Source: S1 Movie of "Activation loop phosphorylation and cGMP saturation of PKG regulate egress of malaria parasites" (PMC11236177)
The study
The authors change phosphorylation sites in PKG, the only cGMP-dependent protein kinase of Plasmodium falciparum, in blood-stage parasites grown in human red blood cells. Rapamycin (RAP) triggers a DiCre gene swap that replaces the normal PKG with a chosen version fused to eGFP. They then test egress, the exit of parasites from the host red blood cell.

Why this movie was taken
It shows the comparison line, pkgsynth_GFP, in which the swapped-in PKG carries no phosphosite mutation, only a recoded gene and the eGFP tag. One field holds both DMSO-treated (mock) and RAP-treated mature schizonts. Grey is DIC; green is PKG-eGFP and marks RAP-treated parasites. DMSO-treated parasites have no green. According to the methods, DIC images were taken every 10 s for 30 min and fluorescence only every 2 min, so the green may update less often than the grey. No clock or scale bar is visible in the two frames seen.

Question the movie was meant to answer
Do green and non-green schizonts egress during filming, and do the two groups behave alike or differently?

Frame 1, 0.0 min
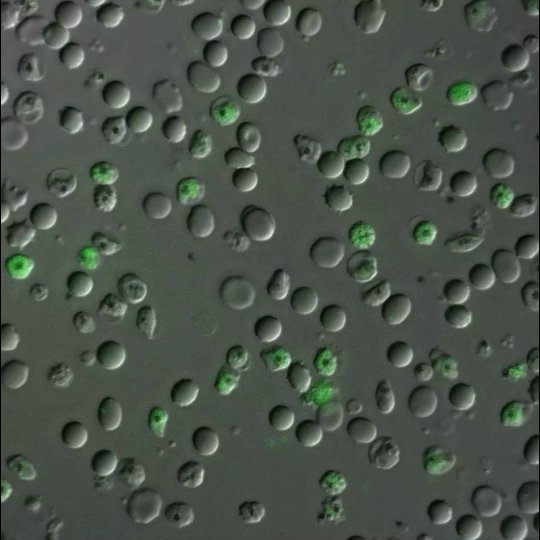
Malaria schizonts, each a packet of daughter merozoites, sit here among smooth, uninfected red cells. Every packet is enclosed by two membranes, the parasitophorous vacuole membrane and the host red cell membrane, and egress must break both. In earlier work, rising cGMP activates PKG, which mobilises calcium and triggers release of the protease SUB1 into the vacuole. SUB1 activates effectors that help dismantle the vacuole and the red cell cytoskeleton, so merozoites burst out to invade new cells.

The experiment asks whether swapping in recoded, eGFP-tagged PKG leaves this pathway working, with mock-treated neighbours as the internal control.

At the start, many schizonts of both kinds are still contained. PKG-eGFP fills the RAP-treated parasites in a granular pattern, consistent with kinase distributed among packed merozoites, and several surround a dark centre that is probably haemozoin, the pigment left from haemoglobin digestion. One labelled parasite mass lies inside a visibly paler host cell. Unlabelled infected cells also show textured contents and pigment, though some may be younger or unhealthy parasites.

A few loose, granular clusters, with and without PKG-eGFP, suggest that some schizonts ruptured before filming. A single frame cannot date those events, so only intact schizonts can test egress from here.

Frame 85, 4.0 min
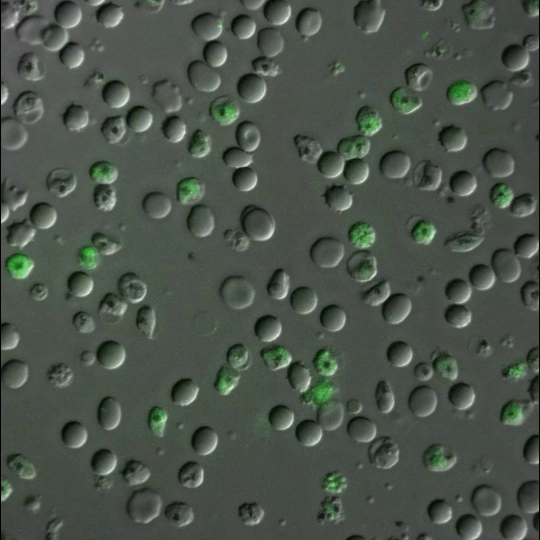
A PKG-eGFP schizont egresses, so the tagged kinase can drive the pathway at least as far as opening both membranes. This labelled parasite, just above an already loose labelled cluster in the lower part of the field, is a compact, rounded packet until 1.4 min. It then loses its smooth outline between one image and the next, separate merozoites stand out, and a few are thrown clear at once and drift away by 2.2 min. Because some merozoites are already outside, the vacuole and red cell membranes must both have been breached. Slow swelling or drift could not do this in one step. The remaining merozoites stay clustered, perhaps trapped in partly ruptured membrane or stuck together. In other work, such clusters disperse over minutes after both membranes have broken (PMC5500368).

One rounded, unlabelled parasite near the left edge shows slightly more distinct lobes, as merozoites would if their packing loosened, but a small focus change could look the same, so I would not count it as egress.

Most other schizonts of both kinds remain contained, some probably not yet mature enough to respond. With one labelled event and no clear mock-treated event, the groups cannot yet be compared.

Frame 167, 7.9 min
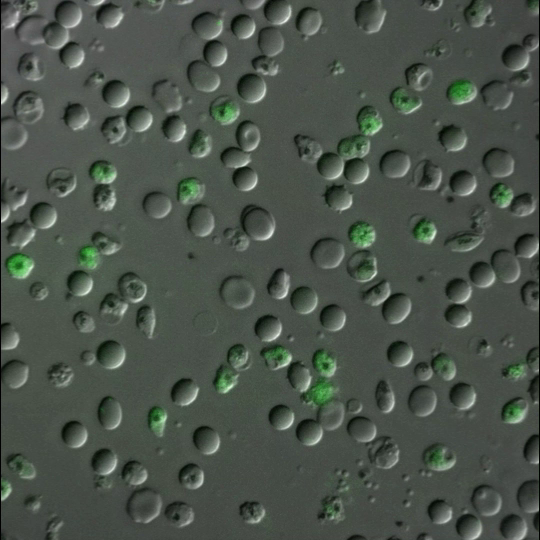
The labelled parasite that opened earlier now disperses its remaining merozoites, so eGFP-tagged PKG supports egress through to free merozoites. One or two work loose from 4.7 min; then, between about 5.4 and 6.1 min, most scatter as single small bodies, and by 6.6 min only a few remain at the centre. A dark body leaves with them, probably the haemozoin-containing residual body. Since a few merozoites had escaped about four minutes before, the delay fits slow freeing from collapsed membrane or from each other better than a second membrane still waiting to rupture.

The PKG-eGFP signal lingers at the centre at 6.0 min and then drops in one step, because fluorescence is sampled less often and single merozoites are faint, rather than because the kinase is destroyed.

In the lower left, an infected cell without PKG-eGFP changes from angular to round by about 6.5 min. In other work, rounding-up of the vacuole precedes its rupture by minutes (PMC11731718), so this mock-treated cell may be preparing to egress, though recovery from distortion would look similar.

No scattered merozoite clearly enters a red cell, and most other schizonts stay contained, so the comparison remains open.

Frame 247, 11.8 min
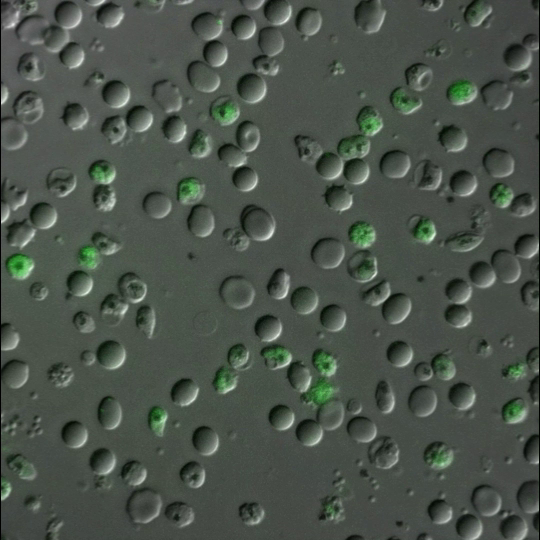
A second PKG-eGFP schizont prepares to egress, so the tagged kinase seems to support the pathway in more than one parasite. This schizont, in the lower right, sits off-centre in an oval host cell until about 9.4 min. From 9.7 min it spreads across the cell, which grows rounder over the next minute. This fits rounding-up, which in other work precedes vacuole rupture (PMC11731718). Only in the last image, from about 11.5 min, do separate merozoites stand out inside a still-round boundary, as expected if the vacuole has just broken while the red cell membrane holds. Calcium-driven SUB1 release is the likely upstream step, but neither is reported here.

Near the left edge, merozoites appear from 9.4 min where there was only empty medium, and more spread inward. They come from a schizont just outside the field. When fluorescence updates at 9.7 min, PKG-eGFP appears over the cluster at the edge, so the parent was probably RAP-treated. This spray therefore adds a labelled egress rather than a mock-treated one.

Most other schizonts stay contained, and I see no clear invasion.

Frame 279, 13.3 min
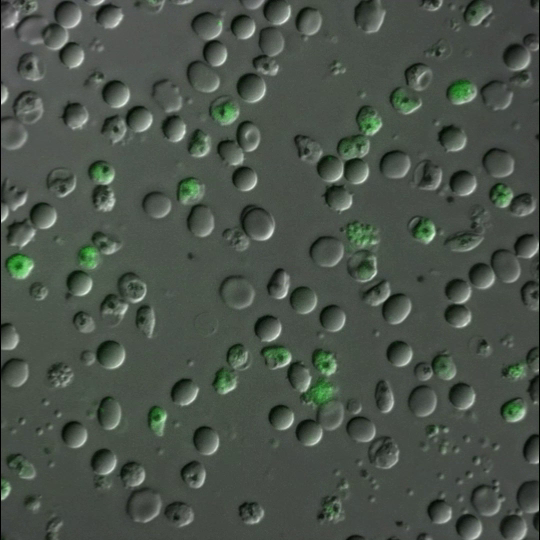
The second PKG-eGFP schizont completes egress, and a third starts, so eGFP-tagged PKG now appears compatible with egress in several parasites. The rounded cell in the lower right bursts between 11.8 and 12.0 min and throws merozoites several merozoite widths outward within about a minute. Its merozoites had become distinct inside a round boundary just one image earlier, so the red cell membrane probably failed soon after the vacuole. That fast outward burst suggests stored tension in the host membrane, probably after SUB1-dependent loosening of its cytoskeleton.

Near the centre, another labelled rosette stays compact until 13.0 min, then opens by 13.3 min into a loose group of granules, with at least one merozoite already at its rim.

When fluorescence refreshes at 13.3 min, PKG-eGFP marks only a few remaining bodies from the second schizont, and most of its merozoites look unlabelled. Weak label still lies beside some merozoites of the left-edge spray, which supports a labelled parent for it.

In the lower right, small bodies touch a red cell whose margin looks newly dented, possibly merozoite attachment, but entry is not shown. No mock-treated schizont clearly egresses.

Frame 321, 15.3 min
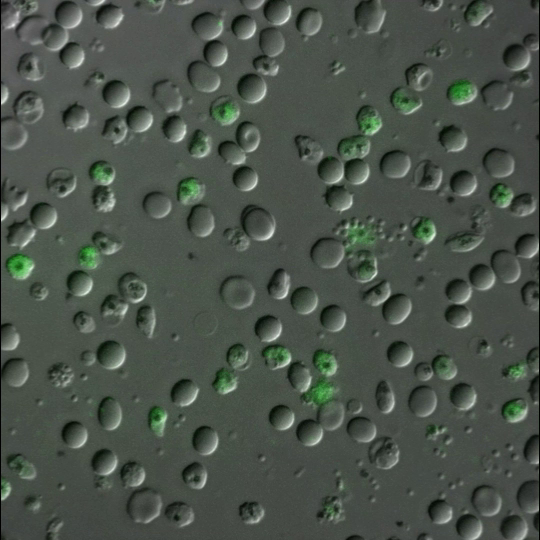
The third PKG-eGFP schizont, near the centre, now sheds its merozoites, completing the egress that began with its opening. Several leave from 13.7 min. By 15.3 min many single bodies fringe the old packet, and others have travelled several merozoite widths, mostly to one side. This release takes over a minute, slower than the second schizont's burst, and suggests that merozoites were held unevenly by collapsed membrane or by one another after the host membrane gave way. PKG-eGFP remains mainly over the packet, though that signal was sampled at 13.3 min and predates most of the dispersal.

Just beside it, a labelled schizont keeps a remnant of pale host cell along one edge, drawn in from a thin crescent to a small, sharp-edged bleb. Its parasite outline hardly changes, so this is probably gradual loss of host volume rather than vacuole rupture.

In the lower right, the dented red cell is round and smooth again. In other work, merozoite contact deforms red cells transiently, within about ten seconds before entry (PMC4344246), but recovery alone cannot show entry.

No mock-treated schizont clearly egresses.

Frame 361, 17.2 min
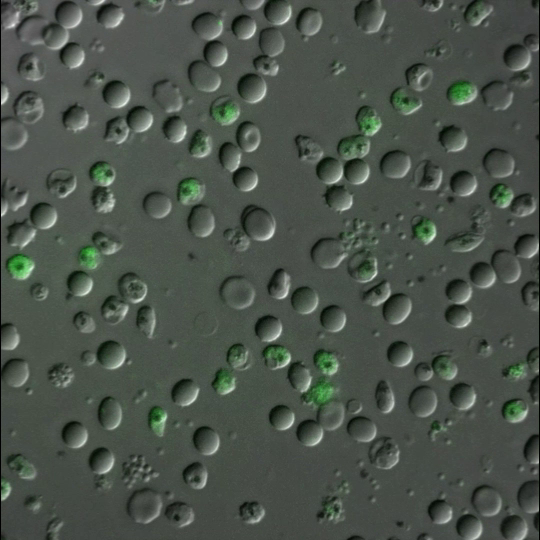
The first clear mock-treated egress occurs, showing that normal PKG and eGFP-tagged PKG both support membrane opening in this field. In the lower left, the infected cell without PKG-eGFP that rounded up some nine minutes earlier is still a compact, granular packet at 15.3 min. At 15.5 min it loses its smooth outline in one step and becomes a loose cluster of distinct merozoites. By 16.2 min the cluster has spread past the old cell outline with no boundary around it, so both membranes have probably opened although the merozoites stay together. When fluorescence updates at 16.9 min no PKG-eGFP lies over them, so the parent's identity is firm.

Near the centre, the third PKG-eGFP schizont's signal drops sharply at that same update as its merozoites thin out, supporting dispersal and delayed fluorescence sampling. The red cell beside them is drawn to a point toward the cluster, probably by merozoite contact, though entry is not visible.

The neighbouring labelled schizonts stay contained. Egress looks qualitatively similar in both groups, but one mock event cannot establish equal timing or frequency.

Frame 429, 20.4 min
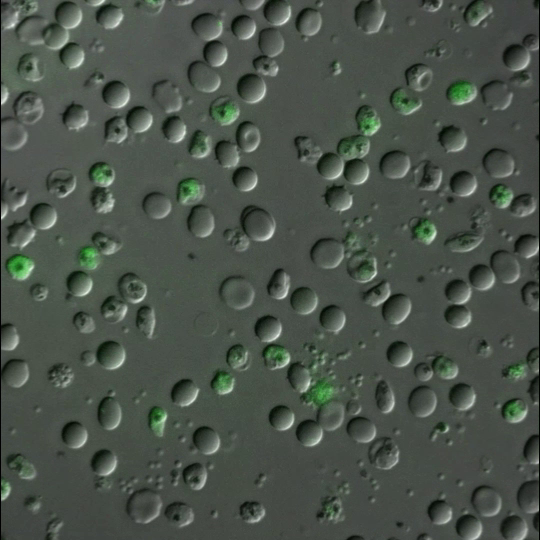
Both genotypes now disperse merozoites fully, so eGFP-tagged PKG supports the same end point as normal PKG. The mock-treated schizont's cluster, open since 15.5 min, holds together for about two minutes, then loosens at 17.6 min and breaks into scattered single merozoites by 18.8 min, leaving a dark body that is probably haemozoin. The first and third labelled schizonts showed a similar delay between opening and release, so the pause is not a defect of the tagged kinase.

A fourth PKG-eGFP schizont, in the lower centre, stays compact until 19.3 min, breaks open at 19.4 min and has scattered by 20.4 min, again shedding a dark residual body. It shows no distinct intermediate here, so probably the final host-membrane rupture was abrupt and vacuole rupture went unseen.

The red cell drawn to a point beside the third cluster rounds up again. Above and left of centre, a red cell that has carried spikes since the start tumbles against its neighbours and shows more of them around 18 min. No merozoite is seen touching it, so this is pre-existing crenation rather than a sign of invasion.

Many schizonts remain contained, so relative timing and frequency stay open.

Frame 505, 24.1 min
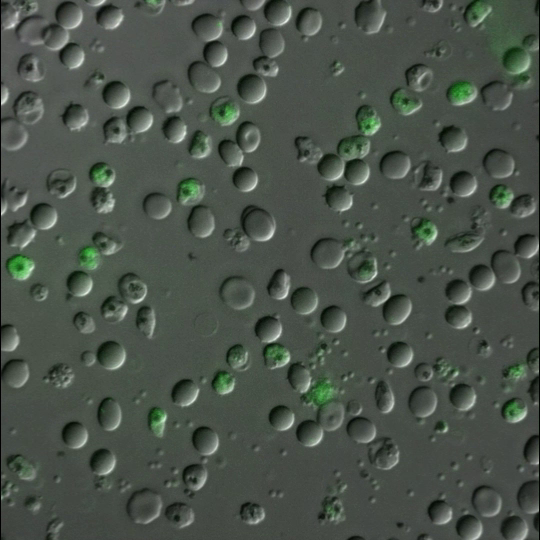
A fifth PKG-eGFP schizont opens, so the tagged kinase keeps supporting egress as more parasites mature. Right of the fourth schizont's scattered merozoites, this labelled packet stays rounded until 22.5 min. At 22.6 min it becomes a loose group of granules with one or two merozoites already outside, and it is loosening but still together at 24.1 min. As in the first and third schizonts and the mock-treated one, its merozoites probably remain sticky or partly held after the membranes open.

At the lower left edge, a sixth labelled schizont, only partly in the field, breaks into granules at 22.9 min and has scattered into single merozoites by 24.1 min. PKG-eGFP covered it while intact and, at the fluorescence update at 24.0 min, overlies the scattered bodies, so this is a labelled release even though part of the parent lies out of view.

The fourth schizont's merozoites thin out further. One nearby red cell carries a small bump, possibly an attached merozoite, but I see no entry.

The labelled schizont beside the third cluster remains contained. Apparent label on an upper-right red cell is probably out-of-focus glow, not PKG uptake.

No new mock-treated egress is clear; unequal maturity or group size could explain that.

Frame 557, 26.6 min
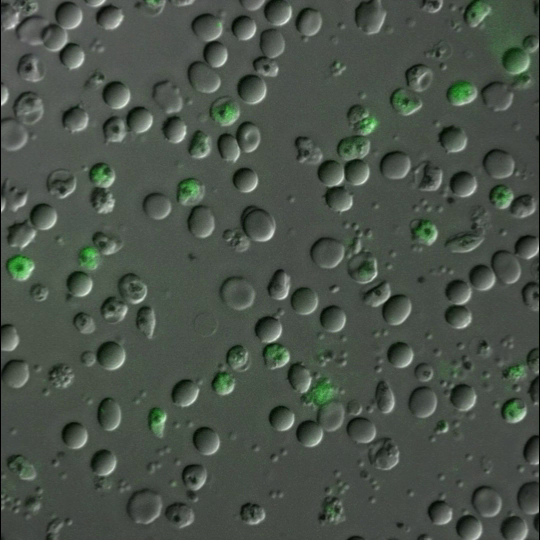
The fifth PKG-eGFP schizont completes release, so another parasite running on the tagged kinase gets from opening to free merozoites. Its cluster breaks up at about 24.4 min, less than two minutes after opening, and scatters further by 26.6 min. Faint PKG-eGFP left at the old site was sampled before this dispersal.

Right of centre in the upper field, a seventh labelled schizont probably opens. It is pressed against an infected cell with little or no label, and the pair keeps one smooth outline until 25.7 min. From 25.8 min the labelled partner becomes progressively coarser, with separate merozoite-sized bodies by 26.6 min, while the other cell keeps its shape and pulls away. Two cells simply sliding apart would not break one of them into granules, although partial opening cannot be told from full rupture here. Its PKG-eGFP seems displaced because the fluorescence image is older than the movement.

The red cell beside the third cluster, pointed again at 24.1 min, rounds up within a minute, consistent with transient merozoite contact, and I see no entry.

No new mock-treated egress is clear.

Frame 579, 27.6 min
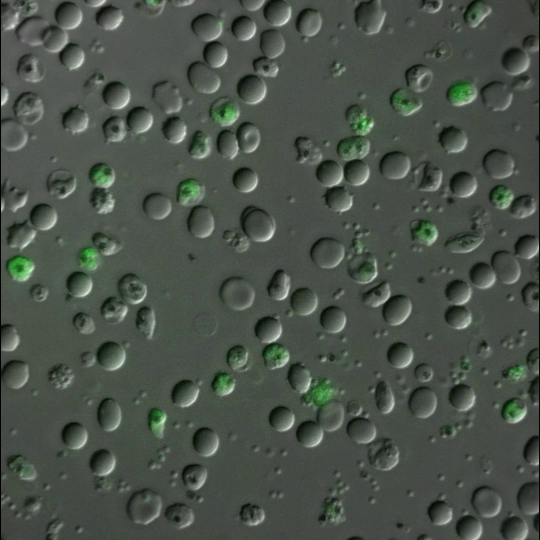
The seventh labelled schizont, right of centre in the upper field, stays open as a cluster, and no other schizont of either genotype clearly starts egress in this minute. At the fluorescence update near 27.6 min, PKG-eGFP lies squarely over its loose, granular lobe, while the neighbouring cell with little or no label keeps its shape. Opening of one of two touching cells explains this better than movement alone. A small free body has appeared beside the granules, but most merozoites remain together, as they did after the first and fifth schizonts opened.

The cells that stay contained are probably not yet mature enough, or not viable, rather than blocked at one shared step.

The fifth PKG-eGFP parent's faint central signal is gone at 27.6 min, with label left only on a few small bodies. That fits the dispersal already seen, registered late because fluorescence is sampled less often.

The upper-right red cell loses its apparent label in one step without changing shape, which supports out-of-focus glow. Nearby red cells still carry small surface bumps, possibly attached merozoites, but none clearly enters.

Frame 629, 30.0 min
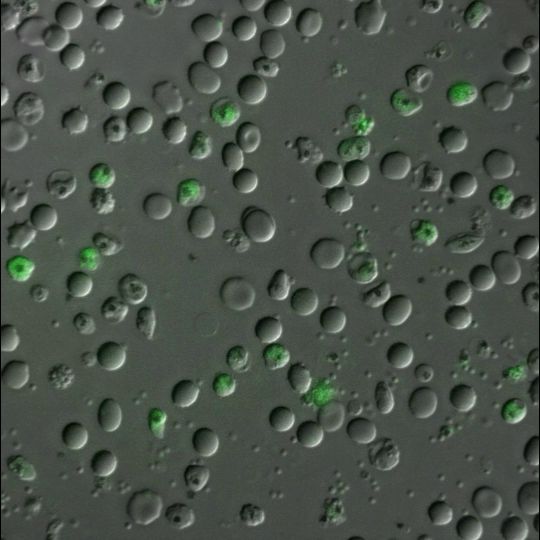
No schizont of either genotype clearly starts egress in these last minutes, so the movie ends with releases spread across the half hour, as expected if each parasite triggers egress when it matures. The contained schizonts, labelled and unlabelled, keep their outlines; some may be late, others arrested or dying.

The seventh labelled schizont, right of centre in the upper field, remains an open cluster of granules beside its unchanged neighbour, with only one or two small bodies next to it, so its full dispersal is not shown. Near the third cluster, PKG-eGFP still marks a few remaining merozoites, and its labelled neighbour stays intact. Above centre, the spiky oval red cell shifts to touch the cell below at about 29 min, probably by passive tumbling. Small bodies remain on several red cells, but none visibly enters.

Six labelled schizonts, one of them at the field edge, and one clear mock-treated schizont dispersed merozoites. Recoded PKG-eGFP therefore supports complete egress, with similar steps in both groups, but one mock event cannot show equal timing or frequency.

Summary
Mature malaria schizonts hold their merozoites inside a vacuole membrane and the red cell membrane. In earlier work, cGMP-activated PKG mobilises calcium and releases SUB1, leading to rupture of both. Here, individual schizonts egressed asynchronously, probably as each matured. The first PKG-eGFP schizont opened at 1.4 min, ejecting a few merozoites at once, and scattered the rest by about 6.1 min. The second spread and rounded within its host cell from 9.7 min, then burst by 12.0 min. A labelled spray entered at the left edge from 9.4 min. The third opened by 13.3 min and shed merozoites over the next minutes. A mock-treated schizont rounded up by about 6.5 min, opened at 15.5 min and dispersed by 18.8 min. The fourth labelled schizont burst at 19.4 min. The fifth opened at 22.6 min and dispersed from 24.4 min. A sixth, at the field edge, opened at 22.9 min and had scattered by 24.1 min. A seventh probably opened from 25.8 min but stayed clustered. Many schizonts of both kinds stayed contained to 30 min, perhaps immature, arrested or dying. Merozoites reached red cells, but none clearly entered.

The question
Both groups egress during filming, and their steps look alike, but the movie answers only partly. Six labelled schizonts dispersed merozoites, a seventh probably opened, and the left-edge spray carries PKG-eGFP, so its unseen parent was probably labelled too. One clear unlabelled schizont, in the lower left, is compact at 11.8 min, open at 17.2 min without label, and dispersed at 24.1 min. Recoded PKG-eGFP therefore supports full egress. Equal timing or frequency remains untested, because there is one clear mock event and starting maturity is unknown. The file holds only 84 distinct grey images; if they were taken every 10 s as stated, every duration here would be about half as long, though the order of events would not change.

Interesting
1. Several schizonts, including the mock-treated one, paused roughly 1–4 min between opening and dispersal, while the second and fourth burst abruptly. In the first, third and fifth, some merozoites were already outside or at the rim when the packet opened, so trapping in broken membrane or adhesion is likelier than a second membrane still intact. In other work, merozoites lacking functional egress control by SERA5 also cluster in partly ruptured membranes before dispersing (PMC5500368). The pause is clear, its cause uncertain. Markers for the vacuole and red cell membranes, filmed every second, would separate these explanations.

2. Some loose clusters never dispersed: one labelled cluster low in the field and an unlabelled rosette near the left edge persist to 30.0 min. They may be failed egress or dead parasites. Persistence is fairly certain, viability unknown. Viability dyes and the same membrane markers would test this.

3. Red cells near released merozoites became pointed or dented, then recovered. In other work, merozoite contact deforms red cells for about ten seconds before entry (PMC4344246), so contact is a reasonable explanation, but I saw no entry and confidence is low to moderate. The spiky red cell above and left of centre was crenated from the start, so it is not evidence of invasion. Labelled merozoites, red cell calcium imaging and an invasion-blocking antibody would test it.

